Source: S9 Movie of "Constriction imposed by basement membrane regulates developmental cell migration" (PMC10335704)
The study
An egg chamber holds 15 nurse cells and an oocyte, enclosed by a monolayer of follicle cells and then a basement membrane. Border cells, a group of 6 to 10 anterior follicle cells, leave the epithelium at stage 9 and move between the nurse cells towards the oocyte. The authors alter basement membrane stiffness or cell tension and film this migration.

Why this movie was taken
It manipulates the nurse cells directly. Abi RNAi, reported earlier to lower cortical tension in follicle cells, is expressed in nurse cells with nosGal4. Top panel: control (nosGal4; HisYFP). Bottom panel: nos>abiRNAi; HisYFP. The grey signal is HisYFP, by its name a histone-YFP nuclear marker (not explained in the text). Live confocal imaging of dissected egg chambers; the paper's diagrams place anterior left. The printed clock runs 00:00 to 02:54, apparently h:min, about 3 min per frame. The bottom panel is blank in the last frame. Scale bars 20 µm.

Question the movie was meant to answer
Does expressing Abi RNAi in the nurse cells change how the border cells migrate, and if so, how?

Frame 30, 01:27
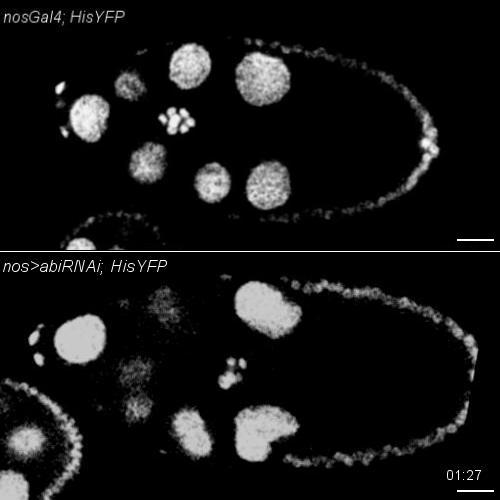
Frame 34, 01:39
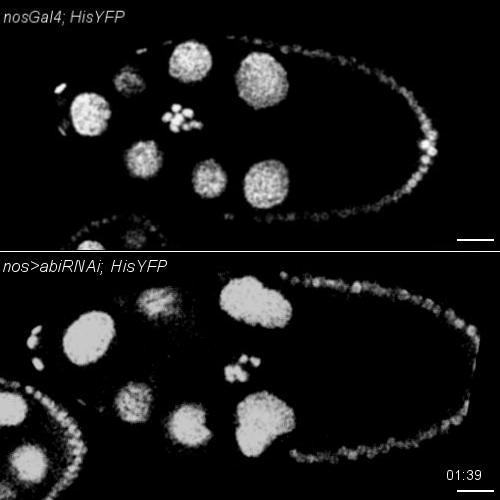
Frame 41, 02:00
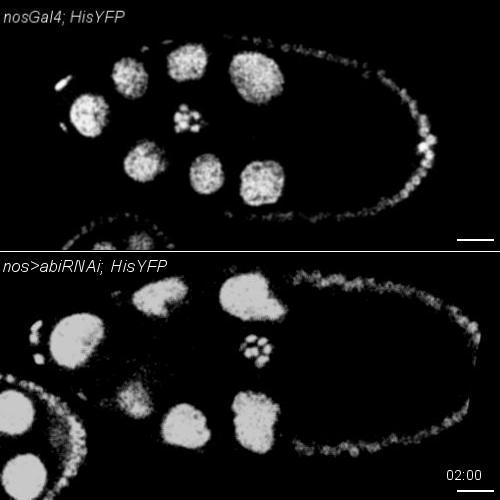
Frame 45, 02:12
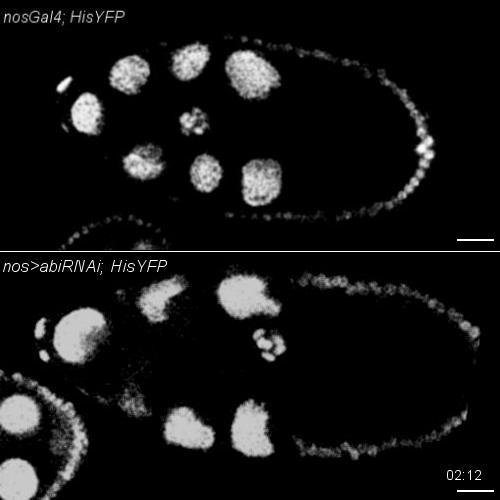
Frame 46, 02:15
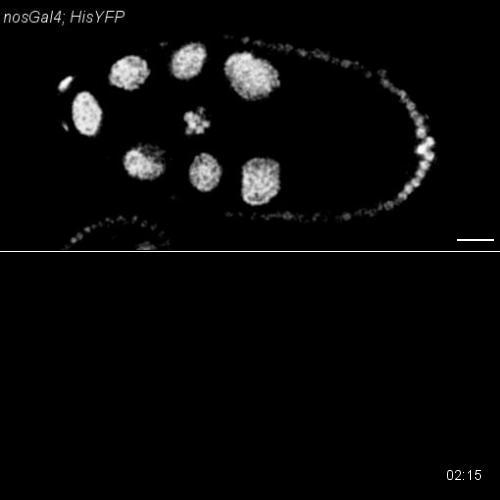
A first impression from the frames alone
Several Abi-depleted nurse nuclei end up hollowed or dimmed on the side facing the oocyte. Seen: the last lower nucleus notches on its oocyte side from about 01:18. By 01:57 to 02:12 the upper second nucleus is a crescent open toward the posterior and interior, the last upper one has a step with a lobe toward the oocyte, the lower middle one is indented on its posterior upper side, and the anterior one fades on its posterior side. The notes treat these as separate reversible notches; the shared direction across nuclei far from the cluster is unexplained. Inference: a polarised load such as cytoplasmic flow through ring canals, a microtubule or actin structure near the canals, or back-pressure from the growing oocyte may indent nuclei poorly shielded by cortical actin. Saturation and single-plane imaging could exaggerate the shapes.

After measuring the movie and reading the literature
Dented nurse nuclei when Abi is depleted
In the single fly egg chamber filmed with its nurse cells depleted of the actin regulator Abi, three of five visible giant nuclei end up with sharp-edged dents facing roughly towards the egg, but a fourth only blurs, the fifth barely changes, and two of six control nuclei show softer bays, so a link to Abi is untested.

Two limits come first. There is one Abi-depleted chamber, and the control is not smooth. With thresholds set to each nucleus's own brightness, 3 of 5 Abi nuclei and 2 of 6 control nuclei are deeply concave in most of frames 41-45. The movie therefore does not show that Abi loss causes the change.

Within the Abi chamber, though, something does change. Deep concavities rise from 5 of 61 nucleus-frames at the start to 14 of 25 at the end, and the median solidity falls from 0.959 to 0.923. The last lower nucleus is notched from 01:18, the last upper gains a step and the upper second becomes a crescent.

These shapes are of two kinds. At the last lower nucleus the concave edge is as sharp as the rest of the outline (3.0 and 3.0 pixels), and the last upper is close (3.6 and 3.2). A slice through a convex nucleus cannot look like that. The anterior nucleus has a soft edge instead (7.1 and 2.8), as an oblique or defocused surface would, and the lower middle nucleus is not dented (0 of 5 frames). The upper second is fairly sharp but moves through the plane. The two control bays are soft (9.0 and 11.3), but clipping sharpens Abi edges, so I do not compare across panels.

The shared direction is half right. In frames 41-45 all five deficits lie on the posterior half (p about 0.005), but two are tiny and the window was chosen afterwards. Only three are accepted dents. Earlier ones pointed towards the follicle wall or the interior.

The paper prints this end state in S7 B' without comment. A referee had remarked on nurse cell morphology; the authors blamed focus, replaced the movie and called the new morphology normal. If the published movie is that replacement (inference), focus does not account for its sharpest notches. Fixed control chambers in S8 C also contain irregular nuclei, which again argues against an Abi-specific reading; live wild-type nuclei in S10 look round.

The nearest work opened concerns actin networks that keep nurse nuclei off ring canals at stage 10B. What might be new is denting earlier, with Abi RNAi. Crowding, flow through ring canals and back-pressure are all untested. The authors' z stacks (30-40 slices) from the five chambers of each genotype could settle whether the dents are real in 3D and commoner after Abi RNAi; ring-canal markers would test direction.

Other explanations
1. Focus or tilt only (about 20%): the authors' answer for an earlier movie. For: anterior edge 7.1/2.8; upper second leaves the plane; control bays soft. Against: last lower 3.0/3.0. Stacks of 30-40 slices were taken, so the authors could test it; the movie does not say which slice or projection it shows.
2. Polarised load, such as dynein-driven flow or oocyte back-pressure (about 8%). For: late posterior alignment; such flow exists at stage 9. Against: earlier notches point elsewhere; ring canals and flow are not visible.
3. Normal variation or culture decline (about 12%). For: control bays, outlines shrinking late (upper second 1456 to 745 px), irregular nuclei in S8 Fig C. Against: live wild-type nuclei look round.
4. Border-cell contact: possible for the last pair only; cannot explain the upper second nucleus, far from the cluster.
5. Clipping or codec: hides interiors and sharpens edges, but outlines survive thresholds 70-140.

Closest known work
Nearest opened: PMC12915960 (passages): FRL- and Ena-dependent actin keeps nurse nuclei off ring canals. Same: germline actin loss disturbs nurse nuclei. Different: stage 10B-11, position rather than dents, other regulators; frl mutants look largely normal to 10A. Left as new: possible dents at stage 9-10 with Abi RNAi.
PMC8896832 (opened, passages): dynein-driven bulk flow from nurse cells to oocyte at stage 9; a candidate load, no nuclear dents in passages read.
PMC9340552 (asymmetric actin cables reposition nuclei): not available.
PMC6829128 (abstract only): actin cages around nurse nuclei at 10B.
PMC10337908 (abstract only): dynein and LINC forces collapse lamin-deficient worm oocyte nuclei.
No Abi/SCAR match in searches 11, 28, 33; searches cover titles and abstracts only.

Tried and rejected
Pooled hull-defect counts (border cells merge at threshold 70), replaced by tracked nuclei. Whole-nucleus dim gradient as a direction measure: points mostly to the chamber interior in both panels, often from the start. Fixed thresholds across panels of unequal brightness, replaced by thresholds relative to each nucleus; this weakened the genotype contrast. S14, S1 and S10 as replicates: no nuclear marker.

